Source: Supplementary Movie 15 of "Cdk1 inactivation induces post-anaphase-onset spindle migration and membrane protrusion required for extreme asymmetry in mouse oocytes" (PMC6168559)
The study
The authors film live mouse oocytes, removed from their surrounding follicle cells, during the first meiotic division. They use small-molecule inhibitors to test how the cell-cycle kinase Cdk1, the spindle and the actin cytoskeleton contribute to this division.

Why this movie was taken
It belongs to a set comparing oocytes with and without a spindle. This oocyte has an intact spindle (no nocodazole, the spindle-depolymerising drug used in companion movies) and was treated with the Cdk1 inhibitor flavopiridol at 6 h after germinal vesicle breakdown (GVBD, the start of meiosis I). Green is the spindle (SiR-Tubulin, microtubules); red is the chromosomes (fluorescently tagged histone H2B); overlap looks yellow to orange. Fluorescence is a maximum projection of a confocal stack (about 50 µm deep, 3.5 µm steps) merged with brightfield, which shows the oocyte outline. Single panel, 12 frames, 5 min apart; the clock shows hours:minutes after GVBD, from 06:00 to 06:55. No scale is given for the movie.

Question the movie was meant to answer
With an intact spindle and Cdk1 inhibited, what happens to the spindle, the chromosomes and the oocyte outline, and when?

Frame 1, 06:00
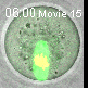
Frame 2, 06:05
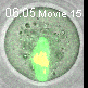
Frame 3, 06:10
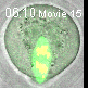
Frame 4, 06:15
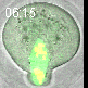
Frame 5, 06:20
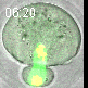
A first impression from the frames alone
Chromosomes split into two similar sets within ten minutes of the first inhibitor frame. Seen: one H2B mass at 06:00 and 06:05, two sets of similar extent at 06:10. Established: separase is normally restrained by securin as well as by Cdk1–cyclin B, so direct Cdk1 inhibition need not free it quickly. Inference: securin was already low at 6 h, was destroyed quickly once Cdk1 fell, or the bivalents were pulled apart without full cohesin cleavage. The companion treated at 4 h, whose chromosomes stayed together for about 50 min according to the notes, suggests that readiness to separate matures between 4 and 6 h.

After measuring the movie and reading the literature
Blocking Cdk1 late splits egg chromosomes within minutes
In the two filmed mouse eggs examined, blocking the kinase Cdk1 six hours into the first division was followed within about ten minutes by the chromosomes splitting into two groups, which the source paper already reports and attributes to protein destruction (including securin) having begun by then.

What is untested comes first: no securin, separase or cohesin reading exists for drug-treated oocytes in what I examined, so cause is inferred.

The split itself is real. One H2B plate of 152 px at 06:00 becomes 165 px plus a small poleward fragment at 06:05 and two masses of 101 and 96 px at 06:10. It survives thresholds 20-100, and the masses move from 16.5 to 38.6 px apart by 06:55. The red display is saturated, so similar area is not proof of equal DNA. The plate is already longer along the spindle at 06:05 (4.5 against 3.8 px), as in the DMSO oocyte just before its split, though Movie 9 shows little such change. Anaphase may therefore have begun here by 06:05.

Two of two opened oocytes treated at 6 h split by 06:10. The DMSO oocyte splits at 07:35. With MG132 before the drug, the membrane protrudes but chromosomes are caught and smeared through the furrow. With drug at 4 h, one mass lasts about an hour and is then drawn out with a strand still joining both sides. The mask does report two blobs late in both failures; the images show them connected. Each is one oocyte. They count against mechanical separation with cohesion intact, but only spreads could exclude it.

The source paper reports this. Its legend gives 10-15 min; its text says proteolysis was beginning at 6 h but not at 4 h, and blames intact securin for failure at 4 h and under APCIN or MG132. Figure 3d shows two H2B sets at 06:10. In Fig. 2d the 23 treated oocytes have a median of about 20 min against about 104 in 33 untreated, so both movies are fast examples. Supplementary Fig. 8 shows failed segregation with drug at 2 h. The first reader's readiness idea is the authors' argument.

One of the first reader's options, 'securin already low', does not fit the average: securin-GFP at 6 h is about 97% of maximum, cyclin B1 about 76% (by eye). Later work says oocytes hold more securin than separase and that securin or cyclin B1-Cdk1 alone can hold separase. A small bound pool, quick loss after Cdk1 falls, or simply oocytes ahead of the average could each explain the speed. That is a modest loose end from two oocytes, not a new finding. Confirmed, and already published.

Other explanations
(a) About to divide anyway: about 0.12 as sole cause. For: plate already broader at 06:05; both movies are fast examples. Against: Movie 9 has the same latency without clear prior broadening; the untreated lower whisker is about 33 min. (b) Bivalents pulled apart without full cohesin cleavage: about 0.06. Against: the MG132 and 4 h oocytes move and furrow but chromosomes stay connected or smeared. The needed test, chromosome spreads or a separase sensor, cannot be run from these movies. (c) Securin already low: contradicted on average, open for one early oocyte. (d) Fast securin loss after Cdk1 falls: a version of the main explanation, compatible but unmeasured. (e) Display or projection artefact: under 0.01.

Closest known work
PMC6168559 (source, opened): same observation, same 4 h versus 6 h contrast, same proteolysis explanation; nothing is left as new in the observation. PMC8280194 (opened): securin exceeds separase in mouse meiosis I, and separase becomes active over 2 h after securin destruction starts; no acute Cdk1 inhibitor in the passages read. PMC12017502 (opened): securin or cyclin B1-Cdk1 alone suffices to hold separase, and loss of both gives early activity; same two-lock logic, but by morpholino and mutant separase rather than acute drug. PMC6416240 and PMC12436617 (search abstracts only): early loss of unbound cyclin B1; separase control across both divisions. Left over: how separation follows so soon while average bulk securin reporter is high.

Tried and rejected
Equal DNA in the two sets: not testable, saturation. Late two masses in Movie 10 as true anaphase: rejected, a strand joins them through 05:45. Automatic distances of about 16-17 px in Movie 12 from 07:15 and 15-19 px in Movie 10 from 05:05 run against 'stayed together' if taken alone; the images show a stretched, connected mass, so these were judged by eye. Movie 17 mask fragments; by eye. Spindle lengths for Movies 9 and 12 discarded, tubulin mask broken up; some axes there are therefore unreliable. Plate broadening before the split as a general sign: not supported, present in Movie 8, absent in Movie 9. 'Ten minutes' as typical: rejected, median about 20 min. 'Securin already low' rejected as an average. Searches for an acute Cdk1 inhibitor with a separase readout at several times found none beyond the source. Reference 28 of the source was not identified or read.

